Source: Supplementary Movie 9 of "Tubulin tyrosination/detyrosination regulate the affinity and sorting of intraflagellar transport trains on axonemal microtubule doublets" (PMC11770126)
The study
The authors ask whether tubulin tyrosination and detyrosination play a role in the traffic of intraflagellar transport (IFT) trains in Chlamydomonas cilia. Kinesin-2 drives anterograde trains (towards microtubule plus ends) and dynein drives retrograde trains (towards minus ends).

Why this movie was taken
It belongs to the ex vivo assay. Living cells lie over microtubules polymerised from pig brain tubulin on a coverslip, in buffer with ATP. A micropipette delivers a tiny shot of detergent that strips the ciliary membrane. Here the cells carry d1bLIC-GFP, a label on the IFT dynein (yellow). The microtubule is TAMRA-labelled (cyan), with its plus end marked brighter. TIRF microscopy, 40 ms per frame; the printed clock ends at 4.920 s. Scale bar 5 µm. One narrow cropped panel. The thick yellow bars in the first frame are not labelled, and the moment of the detergent shot is not marked.

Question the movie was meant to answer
What does the dynein-labelled material do after the detergent shot, and how does it behave relative to the polarity-marked microtubule?

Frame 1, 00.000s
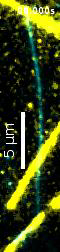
The thick, saturated d1bLIC-GFP bars are probably Chlamydomonas cilia, packed with IFT dynein and lying against the coverslip. Inside an intact cilium, kinesin-2 carries anterograde trains to the tip with dynein aboard as inactive cargo; there the trains remodel, and dynein drives the retrograde trains back to the base. Each direction normally keeps to its own tubule of the axonemal doublet, the anterograde trains on the B-tubule, rich in detyrosinated tubulin, and the retrograde trains on the A-tubule.

The assay removes that setting. Detergent opens the membrane so that trains can meet a single microtubule of brain tubulin, with ATP present. If released material lands and walks, its direction relative to the brighter plus end indicates which motor is driving, because the dynein label alone marks both kinds of train.

At this moment the label is still concentrated in sharply bounded bars, consistent with cilia that have not yet emptied. One crosses the microtubule and others lie near its two ends, so released trains would have a short way to travel. Small puncta already dot the background and a few touch the microtubule; they may be shed complexes, unbound label or noise, and one frame cannot show whether any move. The plus end is not clear to me here, since GFP signal overlaps the microtubule near its ends.

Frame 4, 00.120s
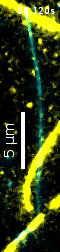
The cilium lying across the microtubule suddenly bends: within 120 ms its free end swings about 1.5 µm toward the microtubule, while the stretch farther back holds its course. That is above 10 µm/s, several times faster than IFT, so the whole shaft is moving, not trains within it. A flexible shaft with one mobile end supports the reading of these bars as cilia. Axonemal dyneins could drive the bend, or the detergent jet could push a poorly attached end; the neighbouring cilia barely move, but they may be stuck down more firmly.

At 0.040–0.080 s the moving end broadens into a ragged patch, then narrows again, leaving faint haze nearby. This may be the membrane opening and spilling d1bLIC-GFP, though sweep during each exposure would also widen it. The cilium remains saturated, so no emptying is evident. Puncta along the microtubule flicker or stay put; none yet makes a clear directed run.

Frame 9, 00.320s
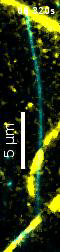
The cilium crossing the microtubule starts to lose its dynein label, probably as detergent breaks up its membrane. Its free end hooks toward the microtubule at 0.160 s, then about 1 µm of saturated d1bLIC-GFP is gone by 0.200 s, replaced by a few puncta. That is far too fast for IFT motors, so bulk release or movement of the shaft out of the TIRF field must explain it. The rest of the shaft then narrows along its far stretch and, by 0.320 s, splits into thick and thin segments with a gap near the microtubule crossing. Uneven membrane loss would leave material clumped along the axoneme like this, though local lifting from the coverslip could also dim it.

Released material reaches the microtubule but does not visibly stay: a bright punctum touches it at 0.240 s and is gone at 0.280 s. This looks like diffusion or flow past, or a brief encounter, rather than a motor-driven run. The neighbouring cilia stay largely saturated, so opening is not synchronous.

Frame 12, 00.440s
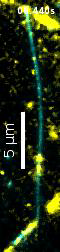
The cilium crossing the microtubule has now largely come apart, leaving some of its d1bLIC-GFP on the microtubule. Its near segment first lies against the microtubule, then its lower end retreats about 1.8 µm in 120 ms. At roughly 15 µm/s this is too fast for IFT motors, so it is probably detergent-driven loss or detachment. By 0.440 s two compact clumps sit on the microtubule, while the far segment has shrunk to a separate clump about 1 µm away.

The clumps may be trains that have captured the microtubule, but membrane or axoneme remnants trapped there would look the same. Neither shows directed movement yet.

Opening now seems to spread: the cilium at the upper end fragments near the microtubule, and the lower one thins and grows patchy, exposing bright tubulin signal beneath. A small punctum on the upper microtubule holds its place throughout, whereas a train at 2–3 µm/s would have covered about 0.3 µm. Binding without walking is possible.

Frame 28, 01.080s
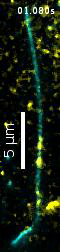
Some d1bLIC-GFP material now appears to be walking. The two clumps on the microtubule first merge and shift together, away from the lower cilium, and then shed particles in that direction. A front particle separates by 0.64 s and advances about 0.9 µm by 1.08 s, about 2 µm/s, within the IFT range and far below the earlier detergent-driven movements. At about 0.84 s the lower clump divides: a second, brighter particle leaves it and follows the first, while the remainder stays where it stalled. These are probably captured trains walking off the material the cilium left behind; the remainder may be inactive or tethered.

The cilium over the lower end loses its label by 0.88 s, exposing a much brighter tubulin segment, probably the marked plus end. The advance is therefore minus-end-directed, as expected if IFT dynein is driving, although drift of the disintegrating axoneme could have contributed to the initial shift.

Binding alone does not ensure fast movement: a punctum that lands near the plus-end segment at about 0.7 s only creeps, near 0.5 µm/s. The puncta held on the upper microtubule go dark, by detaching or blinking. The other cilia keep shrinking.

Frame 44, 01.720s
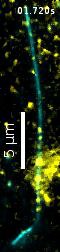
Several d1bLIC-GFP particles now walk independently along the microtubule, away from the bright segment read as the plus end, which strengthens the case for dynein-driven movement. The bright train that left the clump second advances about 1.4 µm in 0.64 s, 2.2 µm/s. The particle ahead of it stops at about 1.1 s and stays bound; the train reaches it near 1.3 s, runs over it without slowing and takes the lead, leaving it behind. A bound complex is therefore no obstacle to this train.

A smaller particle nearer the plus end covers about 1.2 µm by 1.600 s at the same speed and then overlaps a punctum that had landed ahead of it at about 1.2 s and not moved; whether it joins or passes that complex is not yet clear. The big stalled clump holds its place meanwhile, so drift of the whole preparation cannot explain the runs. By 1.720 s another particle, newly landed near the bend, has set off the same way. A punctum high on the microtubule that had gone dark reappears at its old spot, so some immobile complexes probably blink.

The neighbouring cilium swings upright by 1.680 s and at 1.720 s becomes a diffuse cloud over the microtubule. A fast stroke smeared during exposure or a burst membrane would both look like this. Saturated label also returned for about 0.4 s beside the plus-end segment, so the earlier dimming there may partly have been lifting out of the TIRF field.

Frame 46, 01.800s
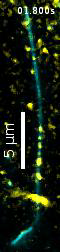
The neighbouring cilium has not burst: by 1.760 s its d1bLIC-GFP is again a compact, saturated bar about 3 µm long, now lying across the microtubule. One end stays nearly fixed while the rest swings around it, crossing roughly 2 µm within 40 ms. The cloud was therefore probably a fast-swinging shaft smeared during exposure, perhaps with some membrane leakage. The detergent jet or residual axonemal beating could drive this; IFT motors are far too slow.

The particles on the microtubule survive the sweep, so they are attached to it rather than carried by this cilium. The large clump keeps its place. The spot where the smaller walking particle met a stationary punctum now lengthens toward the minus end, as if the walker were starting to emerge on the far side of the bound complex. The weak puncta between the large clump and the leading train sit where label already rested before the sweep, so they need not be new arrivals; one of them is the particle the train overtook. The leading train itself advances about 0.2 µm, compatible with its usual pace.

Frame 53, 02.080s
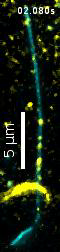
A train-like particle now makes the clearest sustained run so far. The leading d1bLIC-GFP particle advances steadily away from the presumed plus end, about 0.6 µm in 0.28 s, or 2.2 µm/s, which fits minus-end-directed transport by IFT dynein. Two smaller particles behind it and the large clump barely move, so the microtubule is not simply sliding and carrying its cargo along.

The smaller walker that had overlapped a stationary punctum since about 1.6 s emerges from it by 1.880 s and goes on toward the large clump at roughly 2.3 µm/s, close to where its earlier run would have brought it without any delay. The punctum stays behind, so the walker has most likely run past an immobile complex, as the leading train did, rather than been released from it. By 2.080 s it is closing on the large clump.

The neighbouring cilium's faint half becomes saturated by 1.880 s, probably by settling into the TIRF field, so this cilium still retains much of its label. Its crest then bows toward the minus end at about 5 µm/s, consistent with flow or axonemal bending. The leading train lies ahead of the cilium and keeps its own pace, so it is not visibly pushed.

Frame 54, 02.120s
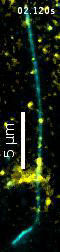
The cilium crossing the microtubule abruptly loses its compact arc within one 40 ms frame. Its d1bLIC-GFP becomes a ragged band about 2.7 µm long, displaced roughly 0.7 µm toward the presumed minus end, with haze reaching about 1 µm farther. A separate clump remains near where one tip lay. This could be membrane rupture spilling IFT material, with the tip breaking off or retaining its label. However, a similar cloud at 1.720 s was followed by a compact cilium, so a fast lash smeared during exposure is equally plausible; a return to a compact bar would favour motion. Either way, the displacement, above 15 µm/s, is not IFT transport.

The large clump on the microtubule stays in place but now overlaps the cilium's signal, so new loading cannot be distinguished from superposition. The leading particle shifts only about 0.1 µm, compatible with its earlier walk, while the two smaller ones behind it hold still. The attached particles therefore survive this disturbance too.

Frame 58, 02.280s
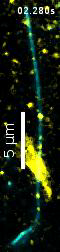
The cilium crossing the microtubule is still swinging rather than emptying, which settles the last note's question in favour of motion. At 2.160 s most of its shaft vanishes, leaving a short stub beside the microtubule; by 2.240 s it is again a compact, saturated bar about 3 µm long, then it smears into a cloud at 2.280 s. It probably lifts out of the TIRF field and sweeps back, pivoting on the stub end. Either residual axonemal beating or detergent flow could drive this, and the cilium evidently keeps much of its d1bLIC-GFP.

While the shaft is away, the large clump is seen at its old place but longer on its plus-end side: the smaller walker has caught up with it and can no longer be resolved. Much of the added label is therefore probably this walker, with no need for a load dropped by the cilium. Whether it will stop there or pass is not yet visible.

The leading train meanwhile walks about 0.4 µm farther from the presumed plus end, near 2.5 µm/s, as the two puncta behind it stay put. Its steady pace despite these lashes supports motor-driven, probably dynein-powered, movement. The punctum nearest the stub creeps about 0.2 µm the same way, too little to call a run.

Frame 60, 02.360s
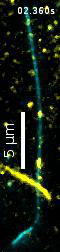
The cilium swings back across the microtubule and is again a compact, saturated bar, so the last cloud was another fast lash rather than a burst. One end stays within about 0.1 µm while the free part first points along the microtubule toward the presumed minus end, then folds out sideways within 40 ms. A swing out and back around a fixed point fits residual beating in the ATP buffer somewhat better than steady detergent flow, though turbulent flow is possible. The visible shaft is now over 5 µm long and runs off the panel, so the 3 µm bars I described earlier were probably only the part lying in the TIRF field.

As it clears, the large clump reappears still bound to the microtubule. The leading d1bLIC-GFP particle walks another 0.2 µm away from the bright plus-end segment, at roughly 2–3 µm/s, while the two behind it hold still. The swing left this probably dynein-driven run undisturbed. A punctum near the pivot has faded, perhaps detached or hidden by the shaft.

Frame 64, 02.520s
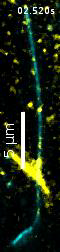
IFT dynein probably keeps the leading particle walking at an even pace: it moves about 0.4 µm farther from the presumed plus end in 0.16 s, about 2.3–2.5 µm/s, shifting a little in every frame. The large clump and the two puncta behind it hold their places, so this is still independent minus-end-directed transport, not microtubule sliding. A punctum already seen on the upper microtubule brightens again at the same spot by 2.440 s, which suggests a complex bound without walking.

The cilium has not come to rest. Its far portion swings about 1.5 µm toward the minus-end side by 2.440 s, near 20 µm/s, while the end beside the microtubule stays roughly anchored. It briefly steadies, then at 2.520 s broadens into a forked patch over the crossing. That is probably another lash blurred during exposure, though membrane leakage is possible. The patch merges with the stationary clump, so any loading there cannot yet be distinguished from overlap.

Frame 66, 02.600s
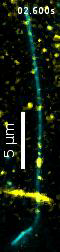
The cilium whips back toward the presumed plus end and is again a compact, saturated bar, so the forked patch was another lash rather than a burst. Its free portion sweeps about 3.5 µm in 80 ms, through a fan-shaped blur at 2.560 s, while the end near the microtubule shifts only about 0.6 µm. Having swung the opposite way just before, it fits residual axonemal beating better than steady flow, though turbulence remains possible.

Once the cilium clears, the large clump is still bound with no obvious gain in label, so the apparent merger was overlap; nothing has visibly emerged from it that could be the smaller walker that reached it. The punctum between clump and cilium is uncovered at the spot it has held since it landed at about 1.2 s, so this immobile complex has stayed on through a passing walker and several sweeps of the cilium.

The leading d1bLIC-GFP particle moves another 0.15 µm or so away from the bright plus-end segment, near 2 µm/s, against the direction of this sweep. That argues against drag by the cilium and for dynein-driven movement. It dims by 2.600 s, but one frame cannot distinguish label loss from flicker.

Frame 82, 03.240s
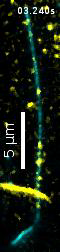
IFT dynein probably keeps the leading particle walking. It covers another 1.45 µm in 0.64 s, about 2.3 µm/s, away from the bright plus-end segment and past a stationary punctum stuck beside the microtubule. It has now travelled roughly 3.3 µm since 1.800 s at nearly constant average speed, so it is probably a processive, multi-motor train. It regains its brightness by 2.720 s, so the dimming I noted was flicker or defocus, not label loss.

The cilium, meanwhile, has gone quiet: its compact, saturated shaft lies across the microtubule with only slight changes of angle. Its beating may have stopped, the flow may have eased, or it may have stuck down. The train's unchanged pace further weakens flow as the driver.

A second, fainter particle emerges from under the cilium at about 3.0 s and walks toward the immobile punctum between cilium and clump, about 0.4 µm in 0.24 s, the same minus-end way. It may have passed beneath the shaft, so the cilium need not block the track, or come off it. One nearer the plus end advances about 0.45 µm and then stalls short of the cilium. The large clump stays put, and the complex the train overtook earlier brightens and fades at its old place, more like a blinking bound complex than a new arrival.

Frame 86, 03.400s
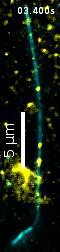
The cilium starts to lash again, so its quiet spell was a pause and its beating had not stopped for good. It stays compact until 3.320 s; then, within 80 ms, its shaft arches roughly 2 µm toward the presumed minus end, at over 20 µm/s, and its d1bLIC-GFP smears into a ragged, branched patch. Earlier clouds like this resolved back into a bar, so blurred bending is likely, whether from residual axonemal beating or renewed flow, but leakage cannot be excluded yet.

The leading train covers about 0.3 µm in 0.16 s, near 1.8 µm/s and still away from the plus end. That is slightly below its earlier 2.3 µm/s, but over so few frames the difference is close to localisation error. The lash does not speed it up, and the large clump and the immobile punctum nearer the cilium stay put, so a common drag is unlikely. The fainter walker that came from under the cilium keeps creeping up on that punctum, until the smeared cilium covers both.

A punctum now shows where the cilium crossed, either left behind or uncovered. The one stalled on the plus-end side has not moved, but 40 ms is too short to test obstruction.

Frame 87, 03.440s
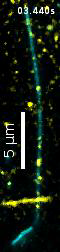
The cilium snaps back into a compact shaft, so the ragged patch in the last frame was again mostly blurred bending rather than a burst membrane. Within 40 ms the densest d1bLIC-GFP signal moves about 2–3 µm toward the presumed plus end, above 50 µm/s. The shaft now lies nearly straight across the microtubule, about 4.5 µm long, and the area the patch covered is almost dark. Released trains would probably have left more haze behind. The bar does look thinner than some earlier ones, so partial label loss or slight lifting from the TIRF field remains possible. This second reversal of direction fits residual axonemal beating, though turbulent flow could still contribute.

The large clump and the punctum at the old crossing site hold their places through the sweep, so both are probably bound to the microtubule. The leading train shifts less than 0.1 µm away from the plus end, compatible with its usual dynein-like pace but too little to confirm it here. It is clearly not dragged back with the cilium.

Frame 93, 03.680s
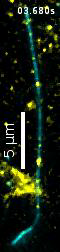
IFT dynein probably keeps driving the leading train, but more slowly. The train hardly moves for the first 80 ms and then advances frame by frame away from the plus end, about 0.35 µm in 0.24 s. That averages near 1.5 µm/s, against the earlier 2.3 µm/s; a brief pause or weaker motor engagement would explain it. The cilium is nearly still meanwhile, so flow from its lashes is not needed for the train to move.

The cilium regains a thick, saturated shaft by 3.480 s, so its thinness in my last note was probably lifting from the TIRF field, not label loss. It arches slightly at 3.640 s, then lashes toward the minus-end side by over 2 µm within 40 ms. Intact Chlamydomonas cilia beat at about 60 Hz (PMC7857514), so these isolated strokes would be badly disturbed beating, if not flow.

The immobile punctum between clump and cilium, bound for over 2 s, vanishes at about 3.52 s, just as the faint walker reaches it. The walker's own signal lingers beside the spot and is lost by 3.640 s. An encounter that knocked complexes off would look like this, but detachment by chance or bleaching is equally possible. The large clump stays bound, and the punctum stalled on the plus-end side does not move.

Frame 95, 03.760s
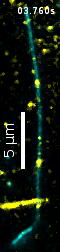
The cilium completes another stroke and recoils toward the presumed plus end, so the ragged patch in the last frame was again a blurred lash, not a burst. At 3.720 s its end already lies faintly across the microtubule while the rest is still arched. By 3.760 s the whole shaft is straight and saturated, its far part having swept about 2 µm in 40 ms. This staggered straightening suggests a bend running along the axoneme, which fits disturbed beating, though elastic recoil or flow could look similar. The swept area is left dark, so little d1bLIC-GFP was spilled.

IFT dynein probably still drives the leading train: it moves about 0.1 µm away from the plus end, opposite to the recoil, near its recent slower pace. The large clump stays bound, but the punctum at the old crossing site is no longer visible and may have detached. The one stalled on the plus-end side looks brighter only where the cilium now overlaps it, so that is not evidence of loading.

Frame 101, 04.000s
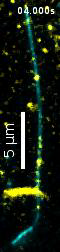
IFT dynein probably still drives the leading train, a little below its early pace. The train advances about 0.5 µm in 0.24 s, near 1.9 µm/s, still away from the presumed plus end, against 2.3 µm/s before 3.1 s. The cilium is nearly still for most of this run, which again argues against flow. The large clump stays bound. A faint punctum beside the microtubule flickers just ahead of the train; it has marked the same spot since the movie began, and by 4.000 s the train is only about 0.5 µm from it.

Between the clump and the cilium, several weak d1bLIC-GFP puncta appear by 4.000 s without a traceable run. They may be newly released complexes binding the microtubule.

The punctum on the plus-end side stays put although the cilium now lies farther away. That makes obstruction less likely than an inactive or tethered complex, though the clear path is very recent. The cilium starts another bend: between 3.960 and 4.000 s its far part moves almost 1 µm toward the minus-end side, while the crossing shifts much less.

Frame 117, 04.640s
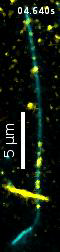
IFT dynein probably still drives the leading train, but at only about half its earlier pace. The train advances about 0.7 µm in 0.64 s, near 1.1 µm/s, always away from the presumed plus end. The drop comes at about 4.05–4.1 s, as the train touches the faint punctum beside the microtubule that it had been approaching. The two overlap from then on; the train then works past the spot, and by 4.64 s its core lies just beyond it. It has not visibly dimmed, so large label loss does not explain the slowing. Contact with this bound complex, or load picked up from it, is now a plausible brake, although the train ran over another bound complex earlier without slowing, and fewer engaged motors would look the same.

The cilium straightens by 4.120 s, its crossing shifting about 0.5 µm toward the plus end, then stays nearly still and compact while the train keeps walking.

The large clump stays bound. The weak puncta between it and the cilium persist and brighten without running, consistent with binding but not walking. The one on the plus-end side dims at 4.440 s, recovers, and never moves into the gap before the cilium, which favours an inactive or tethered complex. The next stationary punctum ahead of the train is still about 1 µm away.

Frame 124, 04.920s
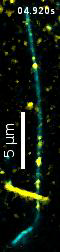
IFT dynein probably keeps the leading train walking at the reduced pace. The train moves another 0.3 µm or so in 0.28 s, near 1.1 µm/s, away from the presumed plus end. Its core has left the bound punctum it ran into, but it has not sped up, so if that contact slowed it, the effect outlasts the meeting; a picked-up load or fewer engaged motors remain guesses. The next stationary punctum ahead is still about 0.65 µm off, so the movie ends before that encounter can be tested. The cilium lies compact and nearly still, so flow from its strokes is not moving the train.

The large clump and the punctum on the plus-end side stay bound without walking. Weak puncta about 1.4 and 2.1 µm ahead of the clump mark the same spots that have held flickering label since just over 1 s, so they are probably complexes left bound there, or sites where complexes bind again, rather than new arrivals by walking.

Since 1.800 s the train has covered over 5 µm in one direction, and I saw no clear plus-end-directed run. That fits dynein driving the mobile material, while many bound complexes stay inactive or tethered.

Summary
In an intact cilium, kinesin-2 carries IFT trains to the tip with inactive dynein aboard, and dynein drives them back. Here detergent exposes d1bLIC-GFP material to a single brain-tubulin microtubule in ATP. From 0.12 s a cilium crossing the microtubule bends and loses label. By 0.44 s clumps lie on the microtubule, some possibly trains and others membrane or axoneme remnants. A first particle walks off by 0.64 s, away from the bright segment read as the plus end, but stops near 1.1 s. At about 0.84 s a clump divides and a brighter train leaves it; the train passes the stopped particle at about 1.3–1.4 s and takes the lead. A smaller walker passes a stationary punctum between about 1.6 and 1.9 s and joins the large clump by 2.16 s. The leading train covers about 8 µm by 4.92 s, at 2.3 µm/s until about 3.1 s, about 1.7 µm/s until about 4.1 s and 1.1 µm/s afterwards. A large clump and several puncta stay bound without walking. A label-rich cilium lashes across the microtubule between 1.72 and 3.76 s, bends once more at about 4.0 s and is nearly still at the end.

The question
After the cilium opens, some d1bLIC-GFP material binds the microtubule and part of it walks toward the presumed minus end, as expected for dynein; much of the rest stays put. The movie answers this partly. Directed movement is clear: the leading train advances in the frames at 1.720, 2.360, 3.440 and 4.920 s while the large clump holds its place, ruling out microtubule sliding. Its pace survives the lashes at 2.520–2.600 s and the quiet spell to 3.240 s, which argues against flow. Smaller walkers go the same way, and I saw no clear plus-end run. Direction is the evidence for dynein, not speed: in living cilia both directions run at 2–3 µm/s (PMC5662288). The leading train visibly comes from the clump the opened cilium left on the microtubule. Less clear are the shot time, the source of the other particles, and train type: the label marks both, and no kinesin is visible.

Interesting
1. The leading train slows late, in about two steps and without visible dimming. The first, from about 3.1 s, has no visible cause; the second, at about 4.1 s, coincides with its contact with a small bound punctum. A picked-up load or fewer engaged motors could explain it. The slowing is fairly certain, the cause is not: earlier the same train ran over a bound complex without slowing. Tracking many such encounters, with photobleaching steps to count dynein and varied ATP, would test this.

2. Many complexes bind without walking; one punctum high on the microtubule keeps its spot throughout, apart from a dark spell at 0.76–1.1 s. Walkers pass such complexes at full speed at least twice, so they need not block the track, although one immobile punctum vanished just as a faint walker reached it. Immobility is clear, its reason a guess. Adding a kinesin-2 or IFT-A/B label, a membrane dye, and microtubules of defined tyrosination would separate inactive trains, debris and lattice preference.

3. One cilium lashes in isolated reversals yet retains saturated label. Its membrane may be partly intact, or its axoneme may still beat on the supplied ATP. I am confident of the bending, moderately so that beating contributes over flow. Mutants lacking axonemal dynein arms, flow-tracking beads and a membrane marker would test this.

